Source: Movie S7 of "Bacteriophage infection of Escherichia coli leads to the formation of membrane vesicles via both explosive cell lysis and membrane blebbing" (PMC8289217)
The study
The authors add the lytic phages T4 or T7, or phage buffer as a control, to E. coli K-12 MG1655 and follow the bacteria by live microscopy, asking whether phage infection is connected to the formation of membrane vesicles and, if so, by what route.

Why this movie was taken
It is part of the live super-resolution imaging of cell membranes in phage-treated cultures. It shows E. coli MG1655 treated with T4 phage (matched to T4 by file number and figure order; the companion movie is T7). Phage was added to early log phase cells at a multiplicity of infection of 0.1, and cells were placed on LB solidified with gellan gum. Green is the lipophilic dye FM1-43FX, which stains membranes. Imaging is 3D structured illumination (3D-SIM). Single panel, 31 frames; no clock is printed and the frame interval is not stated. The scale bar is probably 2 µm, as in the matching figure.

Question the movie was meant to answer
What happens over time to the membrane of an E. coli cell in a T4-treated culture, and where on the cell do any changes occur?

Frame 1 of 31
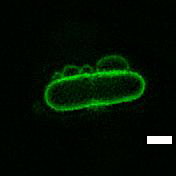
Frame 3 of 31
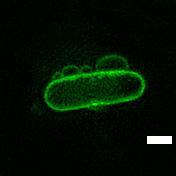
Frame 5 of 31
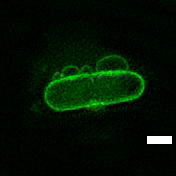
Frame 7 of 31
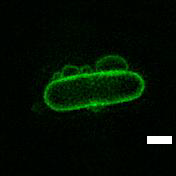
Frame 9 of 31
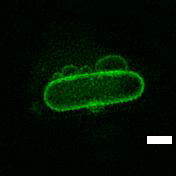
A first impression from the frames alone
Envelope under the blebs is not visibly dimmer than envelope elsewhere. Seen: the cell outline under the dome is among the brightest and thickest stretches, and the outline at the base of the mid-cell bleb is also bright, although the bleb rims themselves are faint. If the outer membrane had simply lifted off, the remaining outline should carry only inner membrane and lose signal by about the amount in the rim. Inference: either dye reaches the inner membrane better where the outer membrane is lifted or leaky, or extra membrane is folded there, or the bulges are vesicles or added membrane lying on a complete two-membrane envelope. The last option would weaken the simple lifting model. Saturation or out-of-focus light could hide a loss.

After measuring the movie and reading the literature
Large blebs seem to carry their own floor
Under the five larger blebs measured on three phage-treated E. coli cells the cell outline is brighter than bare outline, in three of them by about one bleb wall, which suggests closed vesicles resting on a complete envelope instead of lifted outer membrane; small blebs do not show this clearly.

A bleb on a Gram-negative cell is usually pictured as outer membrane lifting off. The outline left beneath should then hold only inner membrane and dim by about one bleb wall. The first reader saw no dimming.

What could not be tested comes first: there are no separate membrane labels, no z-stack and no electron microscopy of attached blebs, and the two smallest blebs on this cell came out against a general claim, with net base ratios of 1.04 and 0.94.

For the larger blebs the outline is brighter. The T4 cell is unsaturated. With background removed the envelope under the broad dome is 1.50 times bare flank and under the large left bleb 1.42, each above 1 in 31 of 31 frames. The excess, 0.49 and 0.41, is close to one rim, 0.39 and 0.43. It ends within about 5 pixels of the dome's edge. The mid-cell bleb's 1.22-1.28 can be explained by its own out-of-focus walls.

In the T7 movie a bleb spreads over a patch and withdraws. The patch goes from 0.77 to 1.03 and back to 0.79, a net gain of 0.39 against a rim of 0.35. I chose that patch after looking, so I measured two more S8 blebs; both bases are brighter than nearby bare flank, though one adjoins a cell junction and the other's flank changes. That makes five of five larger blebs, on three cells, and three of three where a rim was also measured.

The method can see real separation: in S6 two arcs on a round cell are each weaker than the line they later form. A blurred model gives 0.32-0.78 for lifting, 0.98-1.15 for an envelope without a bleb floor, and 1.25-1.65 for a closed vesicle.

Evidence against: a bleb-free pole reads 1.11, an unblebbed S5 cell varies by 11-13%, the contour-shift test ranks only 11 of 230, and S8 correlations over the whole flank are weak or negative outside the crossed patch.

My reading, at about 55%, is that the larger blebs are closed or nearly closed vesicles on a complete envelope. The brightening is seen; the floor is inferred; origin and cause are untested. Budding followed by closure, or debris from burst neighbours as seen in Pseudomonas, both fit. The paper's Fig. 4 shows these cells without measuring this, Fig. 5 shows only free vesicles, and its text says the membranes could not be identified.

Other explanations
1. Simple outer-membrane lifting at the larger blebs: about 0.07. Predicts 0.32-0.78 under the dome; 1.50 measured. Not excluded for small blebs: the model gives about 1.0 for a mid-cell-size bleb with lifted membrane, close to the two small ones at 1.04 and 0.94.
2. Out-of-focus bleb walls: about 0.15. Sufficient for the mid-cell bleb (1.28 modelled). For the dome it gives at most 1.15, and the lumen is dark (0.11 of bare peak), matching about 480 nm half-depth where no-floor base is 0.99. Irregular or stacked blebs in z were not modelled.
3. Better dye access to the inner membrane: about 0.1. Lateral dye diffusion should smear it (established knowledge, not measured here); the step is about 5 px and lasts 31 frames, and in S8 the excess comes within about a frame.
4. Folded membrane reservoir: about 0.05. Mid-cell base rises from 1.24 to about 1.46 as the bleb grows, not the reverse.
5. Uneven staining or SIM reconstruction: about 0.08. S5 CV 11-13% and the bleb-free pole at 1.11 allow part of it; five sites and the S8 reversal argue against it as the whole.

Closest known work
Nearest: PMC4834629 (opened), P. aeruginosa with the same dye and SIM: fragments from explosive lysis form vesicles that 'come to rest on the surface of a neighboring cell'. Same: closed vesicle lying on an intact cell. Differs: species, prophage endolysin, no base-brightness test, no blebbing seen.
PMC8386018 (opened): E. coli mlaE nlpI mutant, electron microscopy of plasmolysis and OMVs forming from the tip. Differs: genetic, no phage, no live measurement.
PMC12448975 (opened): Lpp density model, blebs as untethered outer membrane; passages read contain no images of bleb bases.
PMC8529241 and PMC7918800: seen in search lists only, not opened.
Left as new: a brightness budget under 5 larger blebs in phage-treated E. coli, with one reversal on a single patch. Eight limited searches found no such test.

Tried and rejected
Saturation: excluded in the export. Repeated frames: none. Haze or focus flicker: dome ratio stays 1.37-1.58. Bleaching: per-frame ratios. Small blebs: raw excess not upheld after background subtraction, so dropped from the claim; their narrow lumens make that subtraction uncertain. Mid-cell bleb: explained as well by its own out-of-focus walls. S8 patch was chosen after seeing the data; two further S8 blebs were then measured and agree in sign. First region script failed and was rerun. S5 frame 9, where the traced contour changed, was not used.

